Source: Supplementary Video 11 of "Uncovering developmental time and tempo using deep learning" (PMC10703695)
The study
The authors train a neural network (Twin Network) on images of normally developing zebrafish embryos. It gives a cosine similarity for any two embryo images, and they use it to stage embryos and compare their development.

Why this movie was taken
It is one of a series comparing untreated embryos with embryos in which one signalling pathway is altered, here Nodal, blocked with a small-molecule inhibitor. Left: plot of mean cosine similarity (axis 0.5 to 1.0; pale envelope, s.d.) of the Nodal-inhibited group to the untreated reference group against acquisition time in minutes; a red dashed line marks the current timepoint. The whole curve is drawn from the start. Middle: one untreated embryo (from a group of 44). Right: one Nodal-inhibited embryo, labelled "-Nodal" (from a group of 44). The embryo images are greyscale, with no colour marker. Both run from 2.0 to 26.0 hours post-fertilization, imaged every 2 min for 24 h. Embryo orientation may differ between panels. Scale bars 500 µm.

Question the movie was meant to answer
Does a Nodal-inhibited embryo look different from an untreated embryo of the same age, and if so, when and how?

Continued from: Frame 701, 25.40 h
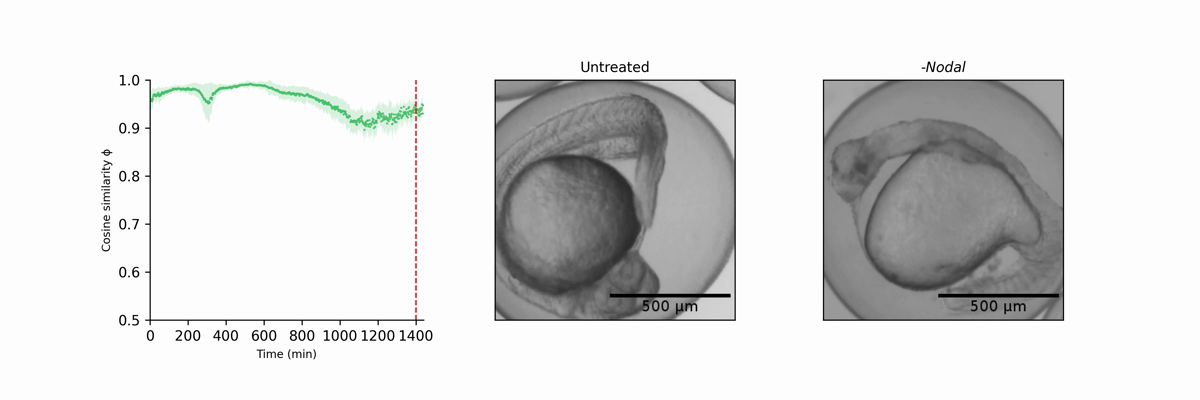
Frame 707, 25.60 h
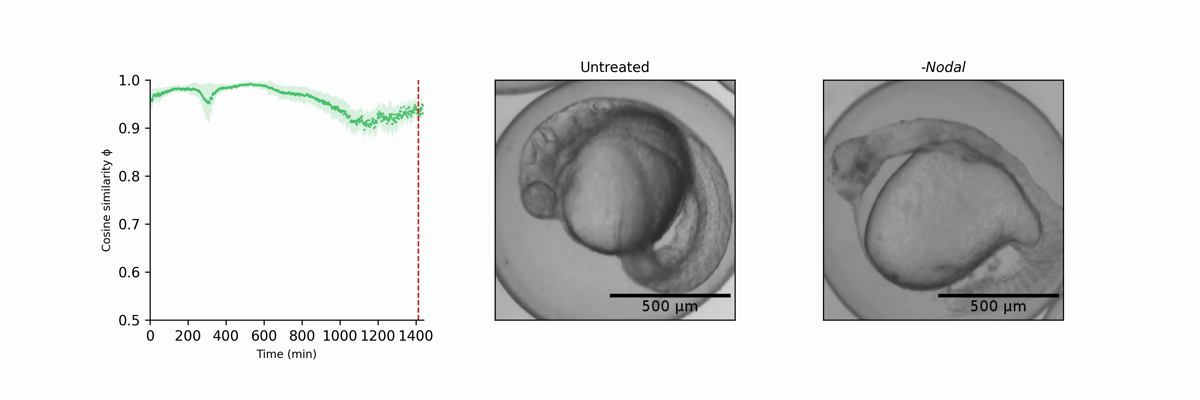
The untreated embryo keeps driving itself round inside its chorion, probably by spontaneous coiling. Its head swings about a quarter turn between 25.47 and 25.50 h, then roughly a third more by 25.6 h. The head-to-tail curve keeps its sense, so much the same flank still faces us. Its tail stays bent near the end of the yolk extension through three views, then curls in a smoother arc, its tip probably lying out of focus across the yolk. This supports a lengthening tail that the chorion holds bent and each coil repositions.

The turn also exposes a lensed eye, the otic vesicle and clear brain folds, probably around ventricles; these were turned into view, not newly formed. The -Nodal embryo, still motionless, shows no comparable eye in its small, patchy head. In other work, losing Nodal-dependent prechordal mesoderm deprives the forebrain of Hedgehog signals and fuses the eyes, but this view cannot show that. Group similarity stays near 0.94.

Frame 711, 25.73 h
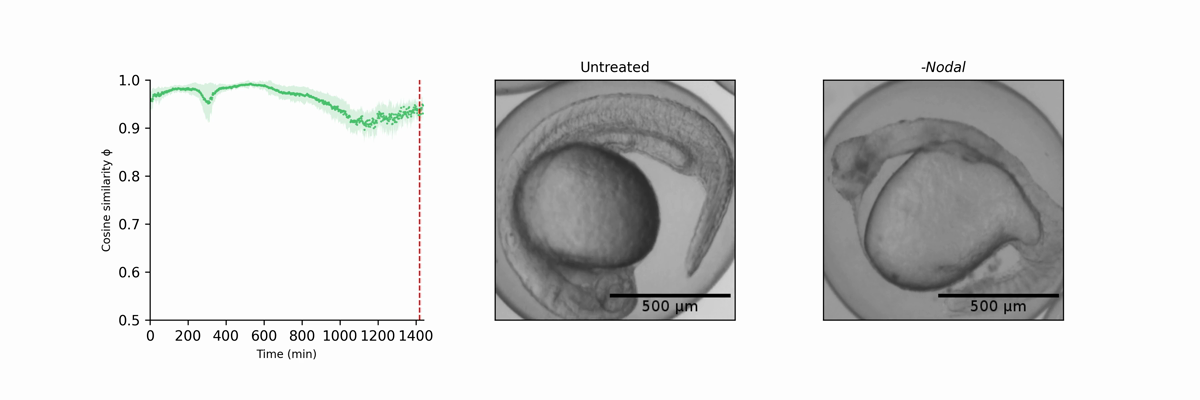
The untreated embryo turns in two steps inside its chorion, probably pushed by brief trunk coils that fall between frames. Its head swings by about a sixth of a turn by 25.67 h, then by a similar amount by 25.73 h, ending beneath the yolk. The head-to-tail curve keeps its sense, so this is again mainly rotation with some roll.

The tail stays sharply bent just behind the yolk extension in both new poses, first lying along the yolk toward the head, then swinging clear into the open space. Its outer bend lies close to the chorion each time, supporting confinement of a tail now roughly 400 µm long rather than a sustained contraction. The new view also brings the trunk's closely spaced somites and the slender yolk extension into profile.

The -Nodal embryo remains motionless, with no discernible trunk somites and a broad, drawn-out yolk corner instead. Group similarity nevertheless stays near 0.94.

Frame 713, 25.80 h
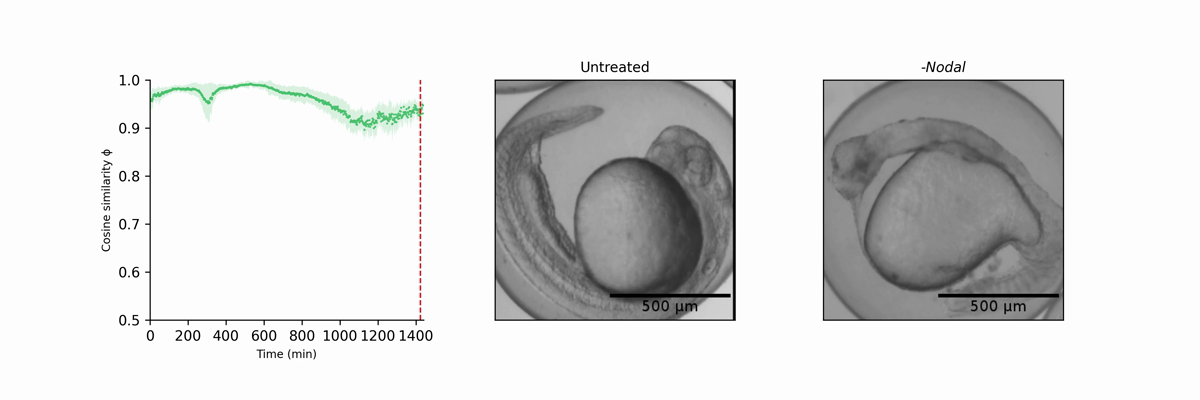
The untreated embryo turns again inside its chorion, probably thrown round by one brief coil of its trunk muscle. Within two minutes its head swings about a third of a turn, from beneath the yolk to the opposite side, and it then rests in this pose to 25.8 h. The head-to-tail curve keeps its sense, so much the same flank probably still faces us. Its tail stays bent near the end of the yolk extension, with the outer bend toward the chorion and the tip now aimed at the head, again fitting confinement.

The turn brings the lensed eye and the otic vesicle into one view, separated by roughly four vesicle lengths. In other work this gap closes as the head straightens, and four to five lengths is normal near 25 h, so development looks on schedule.

The -Nodal embryo stays motionless, with no otic vesicle or somites discernible, yet group similarity remains near 0.94.

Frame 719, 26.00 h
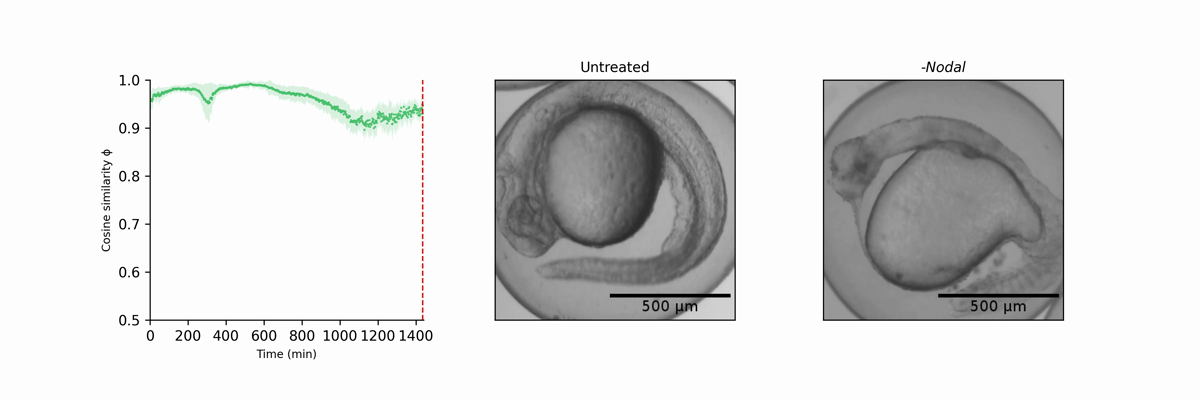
The untreated embryo keeps flinging itself round, probably by brief trunk coils. Its head swings about half a turn by 25.87 h, then half a turn back by 25.93 h, with a roll that brings one eye to the head's edge and blocky tail somites into view. By 26.0 h it has returned to almost its 25.87 h pose, the tail again bent just behind the yolk extension with its tip toward the head. Regaining the same bend after two turns strengthens the case that the chorion sets this resting shape.

The -Nodal embryo ends almost motionless, with a small patchy head, a smooth dorsal band and no discernible trunk somites. Beneath the drawn-out yolk, regular transverse lines cross the tail tissue, possibly tail somites. Loss of Nodal-dependent trunk mesoderm probably explains both the missing trunk segments and the stillness, while neural tissue and probably some tail mesoderm persist.

Embryos therefore differ visibly with age: subtly in gastrulation, clearly from segmentation. Group similarity slips after about 11 h, bottoms near 0.91 around 20–21 h, and ends near 0.94, so whole-image resemblance partly recovers while the tissue defects remain. Similar late changes in the retinoic acid comparison mean that the curve alone cannot be read as Nodal loss.

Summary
Both embryos cleave at 2 h and spread their blastoderm over the yolk from about 4 h, movements that in other work largely proceed without Nodal. There, Nodal from the margin activates Smad2 and directs marginal cells to become endoderm and most head and trunk mesoderm. The untreated margin thickens and bulges locally near 7 h, probably as the shield. Its axis has a head rudiment and a tail bud by 11–12 h, and somite boundaries appear from about 12.3 h. By 17.8 h its tail lifts free; the yolk extension is slender by 19.4 h. From about 20.4 h it changes pose in almost every view, probably through spontaneous coiling, and it has a lensed eye by 23.9 h.

The -Nodal embryo heaps tissue into a dome at 12 h, partly a viewing effect. It later elongates, with a small, patchy head, a smooth dorsal band and probably a tail, whose transverse lines may be somite boundaries, but no discernible trunk somites or coiling. Missing mesoderm probably explains those absences, while neural tissue persists.

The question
Yes, they look different, but this movie answers only partly. The possible shield difference near 7 h and the contrasting shapes at 12.03 h are confounded by orientation. The difference becomes clear during segmentation: at 20.92 h the untreated embryo has chevron somites, a free tail and a yolk extension, while the -Nodal embryo has a knob-like head and an angular yolk. At 25.40 and 26.00 h it still lacks discernible trunk somites and a comparable eye. Group similarity dips to about 0.955 near 7 h, peaks near 0.99 around 11 h, bottoms near 0.91 around 20–21 h and ends near 0.94. Companion retinoic acid and Shh comparisons dip near 7 h and fall to about 0.90 near 20 h too, so the curve is not specific to Nodal loss. One embryo per group, without tissue markers or an untreated-versus-untreated curve, cannot establish onset or cause.

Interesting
1. The group curve dips briefly near 7 h, more deeply than the simultaneous dips in the retinoic acid (0.97) and Shh (0.965) comparisons. Rolling or stage timing probably causes a shared part, and shield loss could deepen it. Confidence in a Nodal effect is low. Compare untreated pairs with orientation-matched embryos, and stain for *gsc* and *tbxta*.

2. The -Nodal yolk stays broadly round at 17.8 h, turns angular by 20.92 h and draws out by 25.40 h. Surface layers or tail growth might shape yolk without normal trunk mesoderm. The shape change is clear; the mechanism is a guess. Image membrane-labelled embryos, confirm mesoderm loss, ablate the tail bud, and stain tail somites.

3. The -Nodal embryo never visibly flips while its untreated partner turns repeatedly. Missing muscle is likely (moderate confidence), but faulty motor circuits or confinement remain possible. Dechorionate embryos, film at high speed, stain myosin, and image calcium in motor neurons. Similarity scatter grows from about 19.5 h, so immobilizing both groups would test how much posture contributes.

